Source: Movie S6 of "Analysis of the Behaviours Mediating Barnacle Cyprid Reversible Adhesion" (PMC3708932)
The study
The authors film living cypris larvae (the final larval stage) of the barnacle Semibalanus balanoides with a high-speed camera. Cyprids walk over immersed surfaces on paired antennules, each carrying an adhesive disc. The study asks how temporary attachment and detachment work.

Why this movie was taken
It is a lower-magnification view of whole cyprids behaving near a surface; a companion movie shows the behaviour closer up. The larvae are wild-caught, with no label or genetic marker described; the image is greyscale and brightness is not a reporter. The methods describe filtered seawater, clean polystyrene chambers, one cyprid per chamber, a 60x objective and 500 frames per second, but this view is much wider and appears to hold several cyprids, so its exact set-up is uncertain. Neither the paper nor a label identifies the pale vertical band. Single panel, 212 frames; no clock or scale bar, and duration and playback speed are not stated.

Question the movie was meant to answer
How do cyprids move relative to a surface, and what happens when they contact it?

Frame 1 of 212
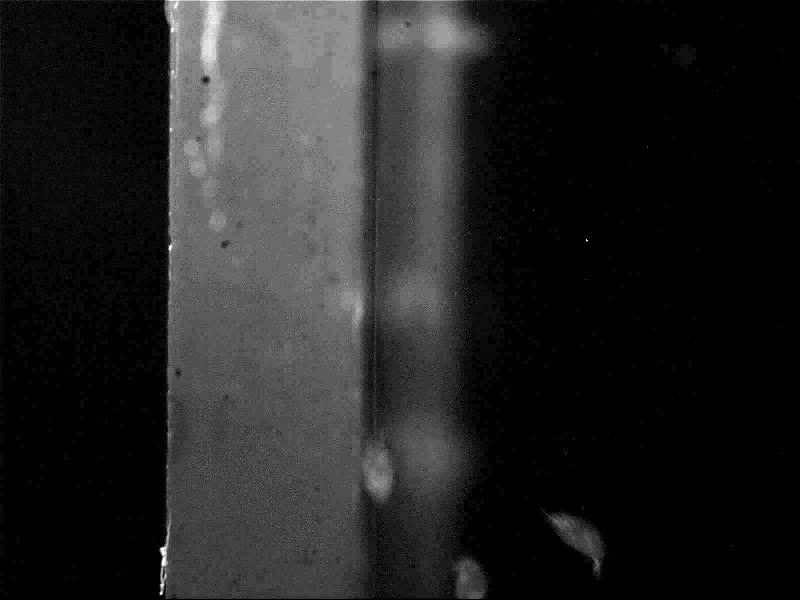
Three barnacle cyprids are sharp enough to recognise, at different distances from what is probably the test surface, the unidentified pale band. The cyprid is the non-feeding settlement stage, living on stored reserves while it looks for a place to cement itself down for life. A bivalved carapace encloses the body and gives the spindle outline seen in the larva out in open water. From other work, six pairs of thoracic limbs beat to drive swimming, while the paired antennules reach forward for walking, each ending in an adhesive disc with sensory setae. The disc's secretion holds the larva temporarily, and muscles must then free it for the next step, so exploration depends on grip that is both strong and quickly reversible. The movie asks how larvae approach such a surface and whether contact leads to holding, walking or leaving.

At this moment one cyprid lies along the band's margin, its long axis nearly parallel to it; it may be touching, but overlap in depth could look the same. Another is partly in view farther out. The open-water larva has a slender projection at one end, either extended antennules or posterior appendages, so I can't yet assign its head. A single frame cannot show who is swimming, drifting or attached.

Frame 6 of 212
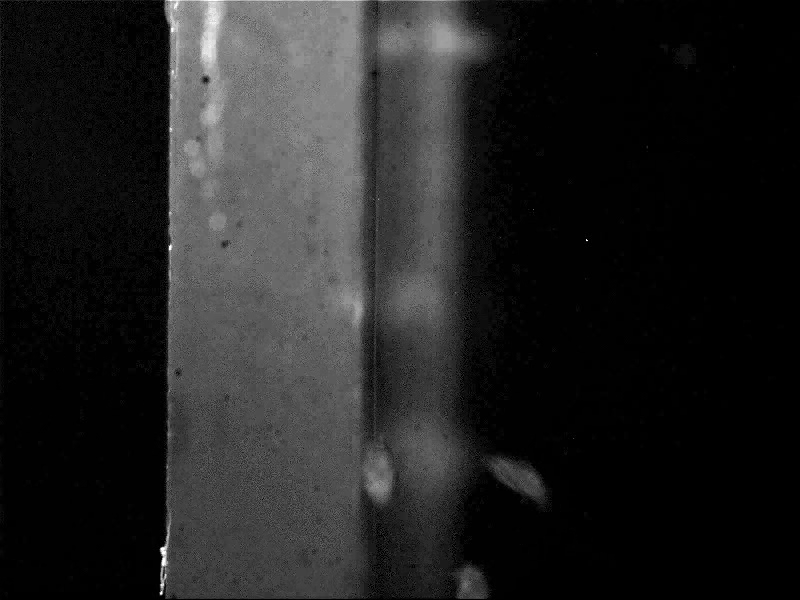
The open-water cyprid is swimming headfirst toward the band, covering about one body length along a nearly straight path. It travels along its own long axis, while the other two larvae slip a little the opposite way along the band, backward relative to their pointed ends. A shared current therefore can't explain its advance, though a passive glide from an earlier stroke could explain part of it. The direction lets me assign the ends provisionally: the tapered leading end is anterior, so the slender trailing projection is probably thoracic limbs or caudal appendages rather than antennules. This projection changes from angled to streaming behind, then becomes hard to see by the end, as expected if limbs push water backward and then fold under the carapace. Individual strokes aren't resolved, and the frame interval is unknown.

The cyprid at the band keeps its orientation but slips by about a twentieth of its length. That small, steady slip fits sinking or very slow flow better than a fixed antennular hold. The swimmer has not visibly made contact, so its grip remains untested.

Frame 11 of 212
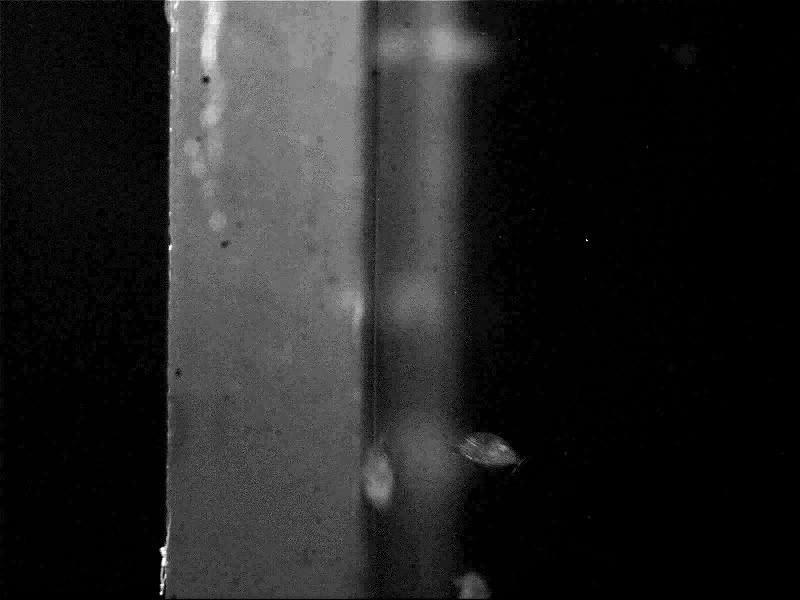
The swimming cyprid is slowing and turning as it closes in, its body axis swinging until it points more squarely at the band. It covers a little over half a body length, with the steps shortening until near the end, when it picks up slightly. Appendages appear below the rear of the carapace, vanish, then reappear and sweep out behind as the larva gains speed. That return supports reading them as thoracic limbs, which emerge from the ventral gape, and suggests separate bouts of beating, with water drag slowing the larva between them. Uneven limb thrust could also cause the turn. The carapace looks sharper, probably because the slower body smears less during each exposure, though a shift into focus or a roll could add to this.

Fine lines at the leading tip in the last frames could be antennules reaching forward, but they are too faint to be sure. The swimmer is still short of the band's sharp margin and shows no sign of being held. The cyprid at that margin slips backward slightly, at the same slow pace as before.

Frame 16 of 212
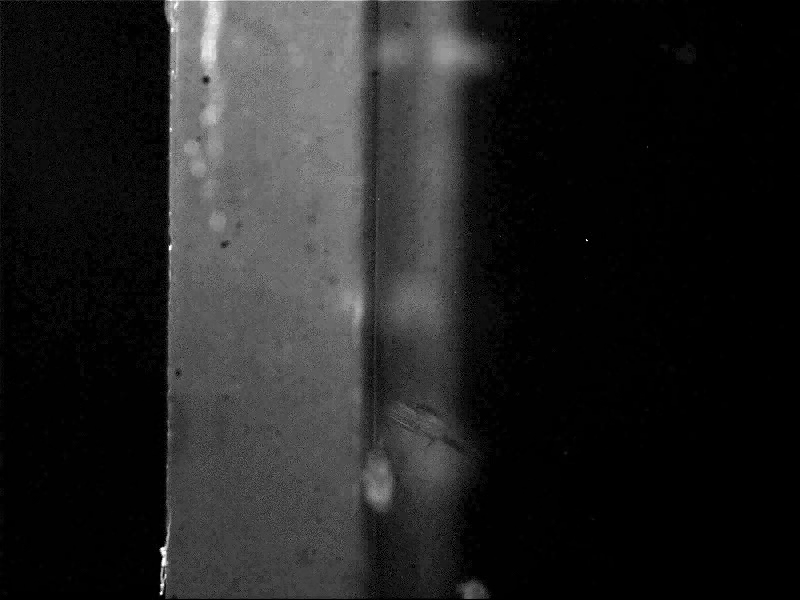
The swimming cyprid drives itself toward the surface with another thoracic-limb stroke, covering roughly a body length in ever longer steps and ending with its leading tip just short of the sharp margin. Projections reappear beneath and behind the carapace at the end, as expected of limbs swept backward in a power stroke. Fine, parallel lines run through the front half along the direction of travel. They are best read as bright points on the carapace smeared by its speed, so they don't show that the antennules are extended.

The larva is no longer turning squarely toward the surface: its axis tilts and its path becomes oblique, carrying it past the front end of the neighbouring cyprid. Its outline looks narrower, which could mean a roll, although the same smearing makes this uncertain.

It neither stops nor pivots about its tip, so there is no evidence yet of adhesive holding. The neighbour at the margin keeps slipping slightly backward.

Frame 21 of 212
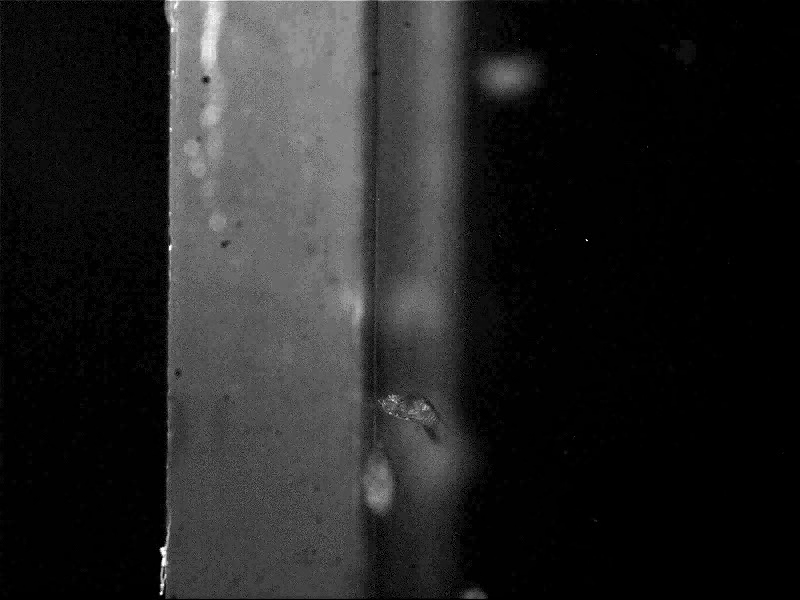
The swimming cyprid has reached the surface margin and stopped, the first sign that contact may be holding it. After a final short advance its front end stays at the margin for the rest of the interval, instead of passing the neighbouring larva. Its rear still moves: the trailing appendages first stream behind, then shorten and bend down as the body swings slightly more square to the margin. A fixed front with a mobile rear would fit antennular discs gripping while the thoracic limbs recover or fold. Simple blockage by the surface, or a pause between strokes, could look the same, and no attached disc is resolved.

Farther along the band, a defocused body, probably another cyprid, moves outward into open water, so approach and departure occur together. The neighbour at the margin keeps slipping slowly backward, so it isn't anchored.

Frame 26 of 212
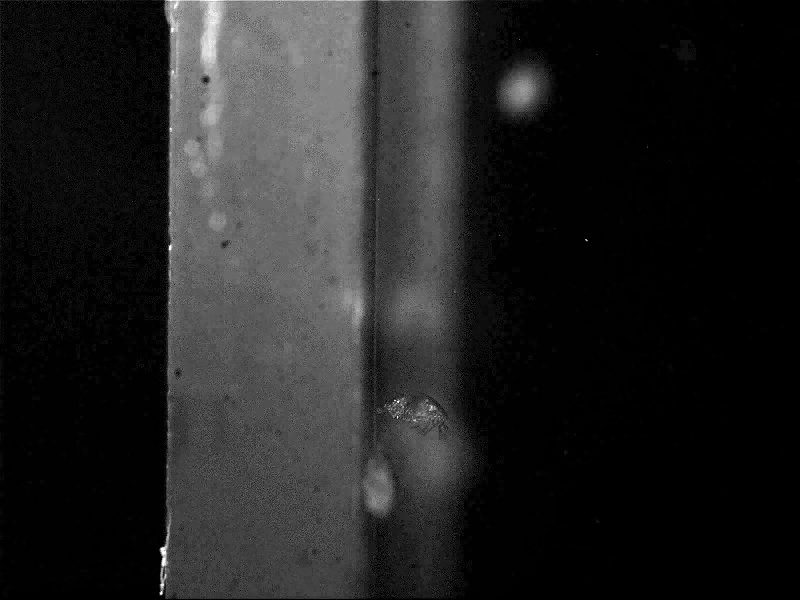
The cyprid at the margin is now backing off slightly, yet it may still be touching. Its carapace slides outward by roughly a sixth of a body length, mostly early on, and then pauses rather than swimming away. As it retreats, a small rounded projection comes into view between its front end and the margin. The end of this projection stays at the margin, and at the same level along it, while the carapace draws away. That is what an outstretched antennule with its tip resting on the surface would look like, tethering the larva at arm's length. The disc itself isn't resolved, and a few frames of contact don't show how strong any grip is.

The trailing appendages shorten, nearly vanish, then reopen as a fan of fine processes under the rear, supporting their identity as setose thoracic limbs. Drawing them forward in a recovery stroke could itself push the body backward, without any active detachment.

The defocused larva in open water drifts slowly outward and along the band, its outline becoming rounder, so it is probably turning. The neighbour at the margin keeps slipping the same way along the band.

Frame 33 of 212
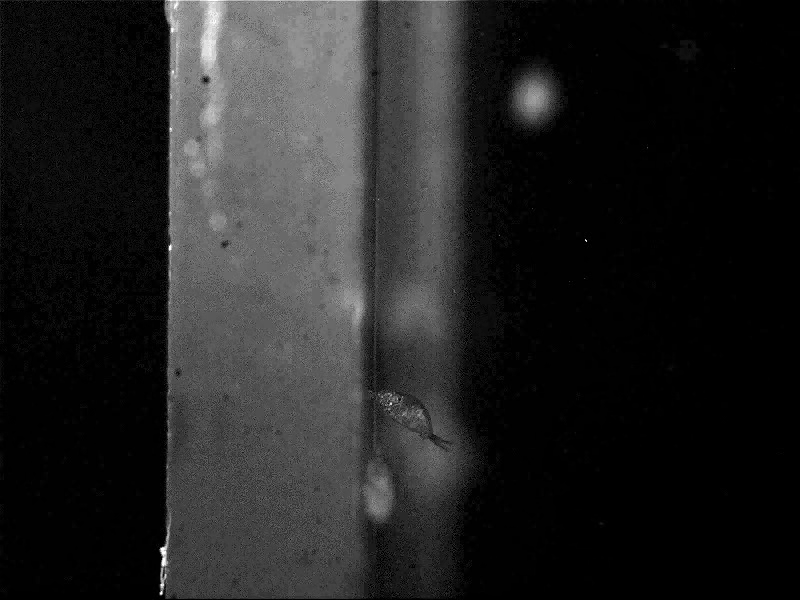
The cyprid drives itself back into the surface with a thoracic-limb stroke, cancelling the small retreat. For the first half of the interval the body hardly moves while the limbs stay splayed beneath its rear, and the rounded projection, probably an antennule, still reaches the margin at an unchanged level. The limbs then sweep back into a narrow, forked bundle behind the carapace, and over the same few frames the front end advances about a quarter of a body length to the margin. Limbs drawn forward before a backward power stroke would explain both movements, strengthening the idea that the earlier backing off was recoil from limb recovery rather than active detachment.

The front also shifts along the margin, away from the neighbour, as the body tilts obliquely. A firmly stuck disc should act as a fixed pivot, so the thrust must break, slide or stretch whatever contact there was. A fine tip reaches the margin again, but no disc is resolved.

The neighbour keeps slipping the opposite way, while the defocused larva drifts slowly outward and is carried along the band in the neighbour's direction.

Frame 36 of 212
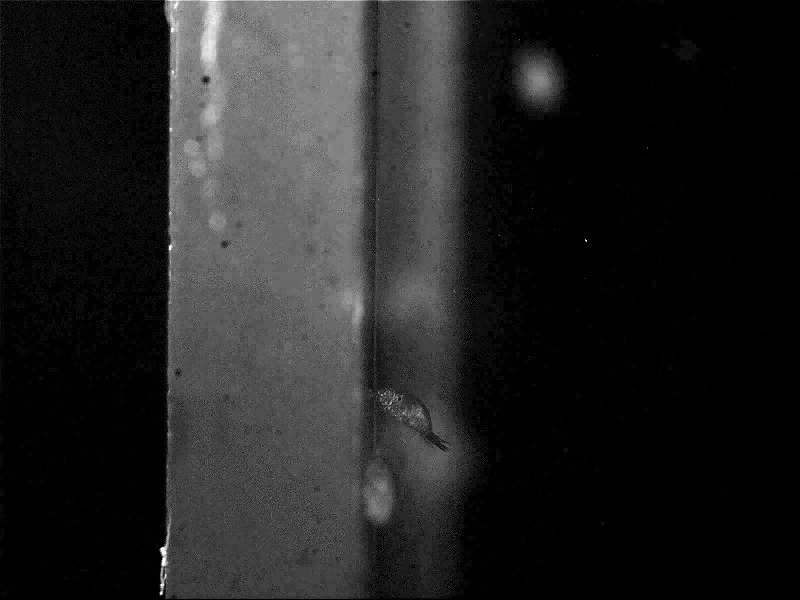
The cyprid pauses against the surface at the end of its power stroke: its front end stays at the margin and the carapace hardly shifts. The thoracic limbs remain extended behind it, but their fork closes into a tighter bundle that bends slightly toward the underside. This is probably the start of the next recovery, before the limbs are drawn forward. The lack of rebound after the push is compatible with antennular holding, but drag in water stops so small an animal almost as soon as thrust ends, so staying put doesn't require adhesion. The next recovery stroke is a better test, since a gripped larva should resist the backward recoil seen earlier.

The defocused larva in open water now moves faster, mostly along the band rather than away from it. It covers roughly a quarter of a body length, most of it in the second half, and its outline tilts. The neighbour at the margin slips slowly the opposite way, so a swimming stroke is more likely than a current, though its limbs can't be seen.

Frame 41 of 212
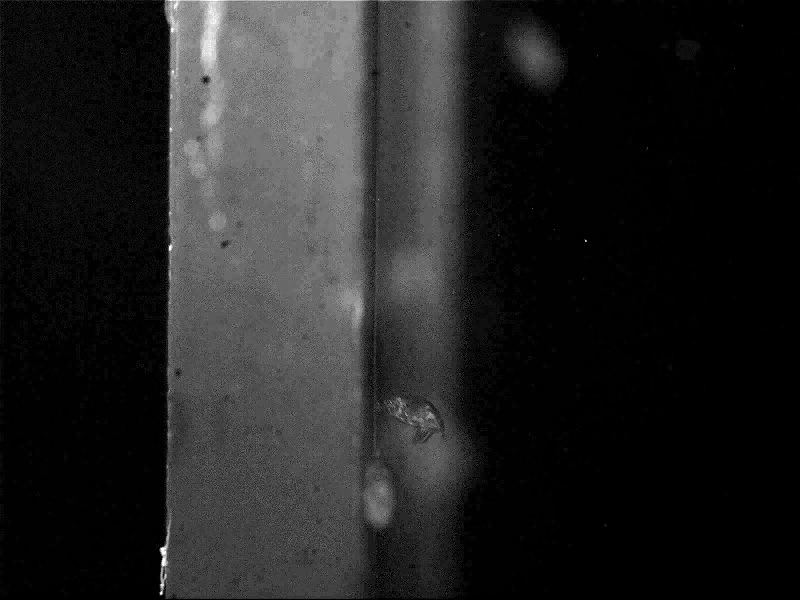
The cyprid makes a recovery stroke and recoils from the surface again, so any antennular grip is too slack or too weak to hold the body in place. For the first few frames the closed limb bundle only bends toward the underside and the carapace stays put. The limbs then swing down and forward beneath the rear, and over those same frames the front slips outward and back toward the neighbour, by roughly a sixth of a body length in all, while the body turns more square to the margin. This matched timing again favours recoil: limbs pushing water forward drive the body back. The tip that reached the margin slides along it and comes away with the body, unlike in the first recoil, when it stayed in place. An antennule may still be outstretched, but I can't resolve one across the gap.

The defocused larva keeps moving along the band, then slows while becoming longer and dimmer, as if gliding after a stroke and turning or leaving focus. A hazy patch nearer the margin shifts similarly; it may be another larva or a reflection, so local flow isn't excluded. The neighbour, however, keeps slipping the opposite way.

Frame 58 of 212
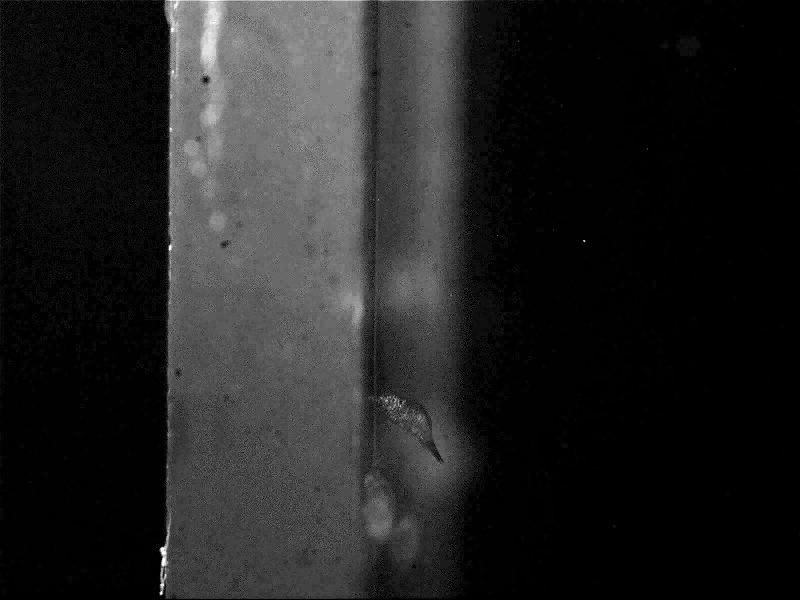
The cyprid completes another limb cycle and drives itself back against the surface, so its contact is being renewed by swimming thrust rather than kept up by grip. The recovery is slow: the thoracic limbs spread into a fan beneath the rear and then fold close to the carapace, while the body slips farther outward and about a quarter of a length toward its neighbour. The power stroke is much quicker, sweeping the limbs into a tight trailing bundle and carrying the front end by about a third of a body length, inward and back along the margin. The cyprid ends tilted away from its neighbour with a narrower profile, so no fixed pivot shows. A fine tip now crosses the margin line, perhaps an antennule probing, though depth overlap remains possible.

The defocused larva leaves along the band; the hazy patch doesn't follow, weakening the shared-flow explanation. Another larva arrives beside the neighbour, which keeps slipping backward at the same steady pace, about a fifth of its length here. That pace predates the arrival, so displaced water or a nudge isn't needed to explain it; sinking is the simpler cause.

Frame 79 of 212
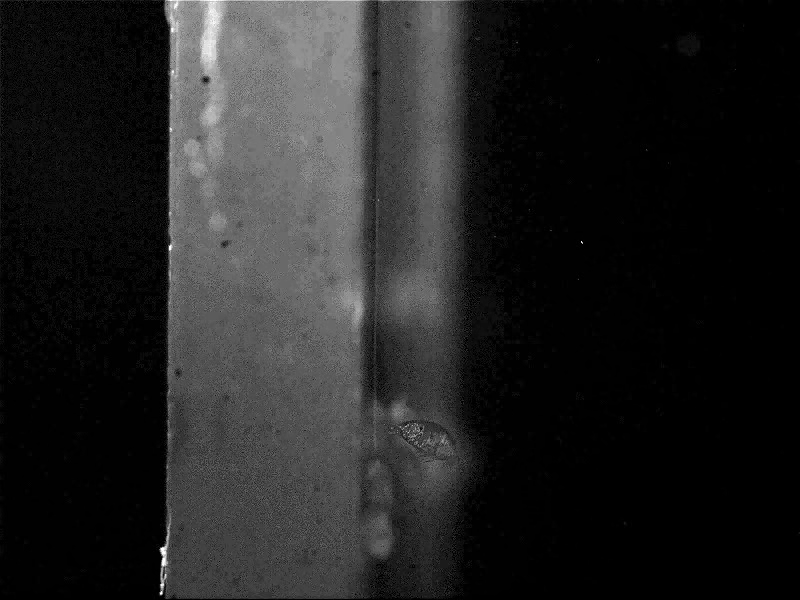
The cyprid has come off the surface and not pushed back, so whatever contact it had did not survive this limb recovery. For the first few frames the trailing limb bundle bends under the body and a fine strand still reaches the margin. The limbs then swing quickly forward, the front end pulls back, again fitting recoil, and the strand comes away. Its rounded tip stays outstretched ahead of the carapace, as an antennule would after losing touch. The limbs then stay splayed beneath the rear with no power stroke, yet the body keeps slipping outward and back toward its neighbour, by about a third and nearly half of a body length respectively. That slower drift could be sinking, residual motion or displaced water.

The defocused arrival probably swims on past the neighbour and overlaps the sharp larva, emerging beyond its front end. It travels opposite to the drift, so a uniform current is unlikely, but its wake could contribute.

The neighbour slips back at its usual pace, about a quarter of its length, and looks longer because a second, overlapping body now shows at its front. Its continuous movement confirms that it isn't rigidly held.

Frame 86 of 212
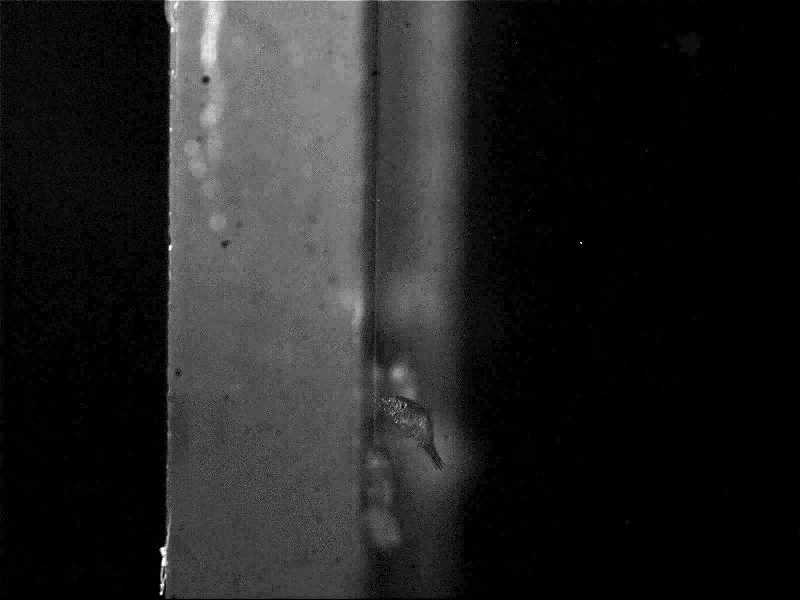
The cyprid re-engages the surface with another power stroke, so the separation seen earlier was a gap between thrusts, not a departure. At first its limbs remain splayed beneath the rear and the body tilts with little advance. The limbs then snap back into a forked trailing bundle within about two frames, and the front end jumps to the margin, travelling about half a body length, more along the surface than toward it. It then creeps to a stop. Arriving farther along the margin fits a fresh contact rather than a pivot around an old one; antennular gripping remains unproven until the next recovery stroke.

The defocused larva beyond its front end is already moving along the band before this stroke, keeps an even pace through it, and almost halts in the last frames. It is probably swimming independently rather than being pushed by the stroke.

The two overlapping neighbours are now drawing apart: the rear one tilts outward and slips back faster than the front one. Neither stays fixed, so this is two larvae moving separately, not one pivoting about a held front.

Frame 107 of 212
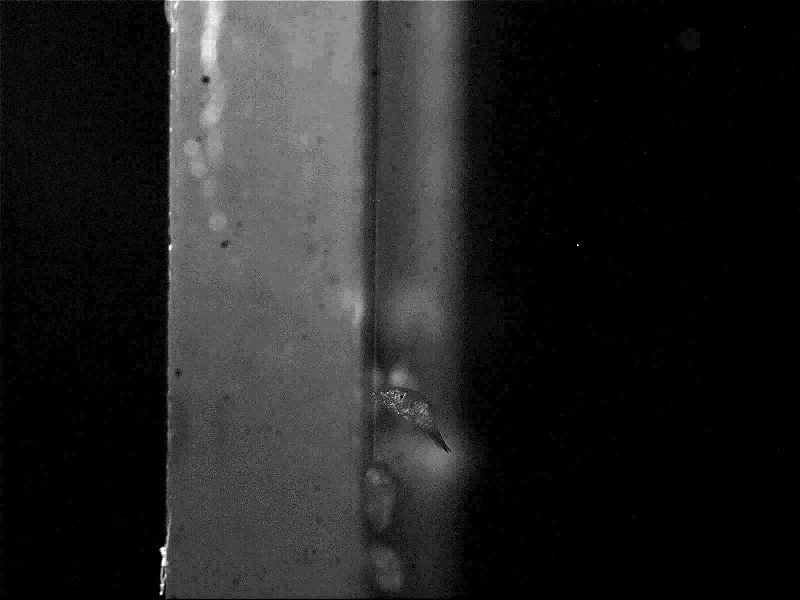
The cyprid goes through a full limb cycle with its front end close to the surface throughout, the best sign of holding since the first recoil. The trailing limbs fold forward beneath the rear, spread there as fine processes, then sweep back into a tight bundle. During recovery the front slips only about an eighth of a body length, mostly along the margin, without the outward recoil seen in earlier cycles. Its tip stays at the margin for the first part but slides along it, so any contact gives way rather than fixing one spot. The slip is also slower than when this larva drifted free, roughly half the pace, as loose gripping or drag near the wall would produce. The rear swings more square to the surface, then returns to an oblique angle with the power stroke. An antennular disc or two may be gripping loosely, but a gentler recovery would also produce less recoil, and no disc is resolved.

Along the margin, the two neighbours are now clearly separate. Both slip backward, the rear one farther, so neither is rigidly fixed; sinking or slow flow could contribute. The defocused larva beyond the cyprid's front has nearly stopped.

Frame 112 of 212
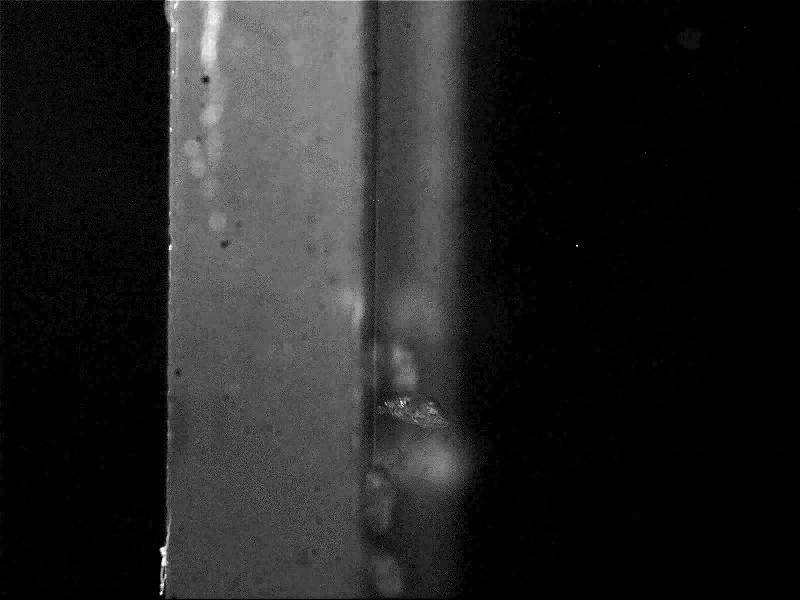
The cyprid begins another recovery, and this one weakens the case for antennular holding. The trailing thoracic limbs first bend, then swing down to stand almost at right angles beneath the rear, and finally fade to a few faint processes, probably spread or folding against the carapace. The front draws back by about a tenth of a body length as the bundle bends, then keeps sliding along the margin toward the neighbours, by roughly a fifth of a length in all. Meanwhile the rear swings outward and away from them, so the larva turns about its mid-body, nearly square to the surface, as a free body would when its limbs push water off-centre. My earlier reading of a pivot near the front therefore now looks doubtful, although slack antennules would still allow this.

A defocused larva emerges further beside the cyprid's front, partly uncovered by this turn, but its far end also extends, so it is probably swimming or turning by itself. Both neighbours slip back only slightly.

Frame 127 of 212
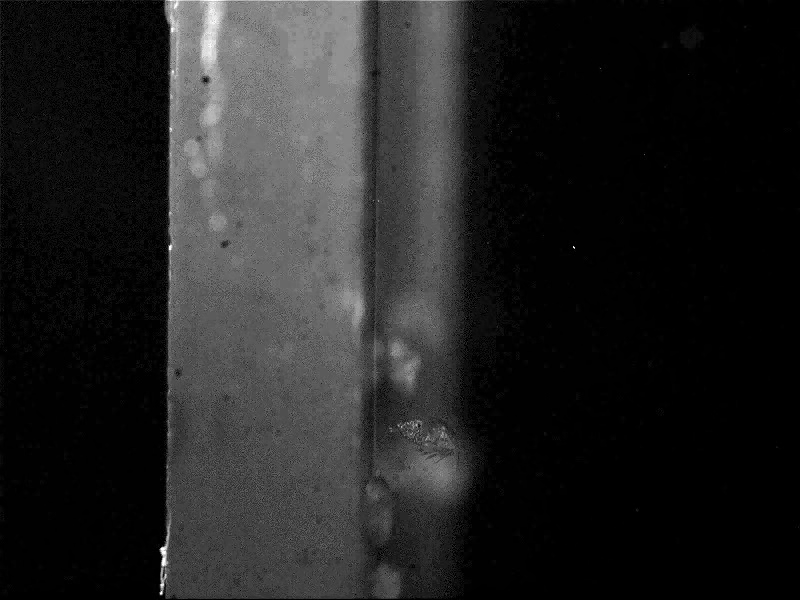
The cyprid is holding its thoracic limbs in the recovered position and drifting off the surface, so its antennules are not anchoring it. The limbs open beneath the rear as a comb of fine processes and stay there with no power stroke. Meanwhile the front retreats by about a sixth of a body length, and the body slides about a third of a length along the margin toward its neighbours. The movement is gradual, unlike the quick shifts during strokes, so recoil alone is a poor explanation. No strand bridges the widening gap, though a thin antennule could be missed.

Both neighbours also slip the same way, but less, while a speck in open water hardly moves in that direction. Sinking is a plausible shared cause, since resting cyprids are generally denser than seawater; the vertical is unknown, and local flow remains possible. Spread setae would add drag and slow such a fall.

The defocused larva beyond the cyprid's front changes from elongated to lobed almost in place, probably by rolling or moving its appendages.

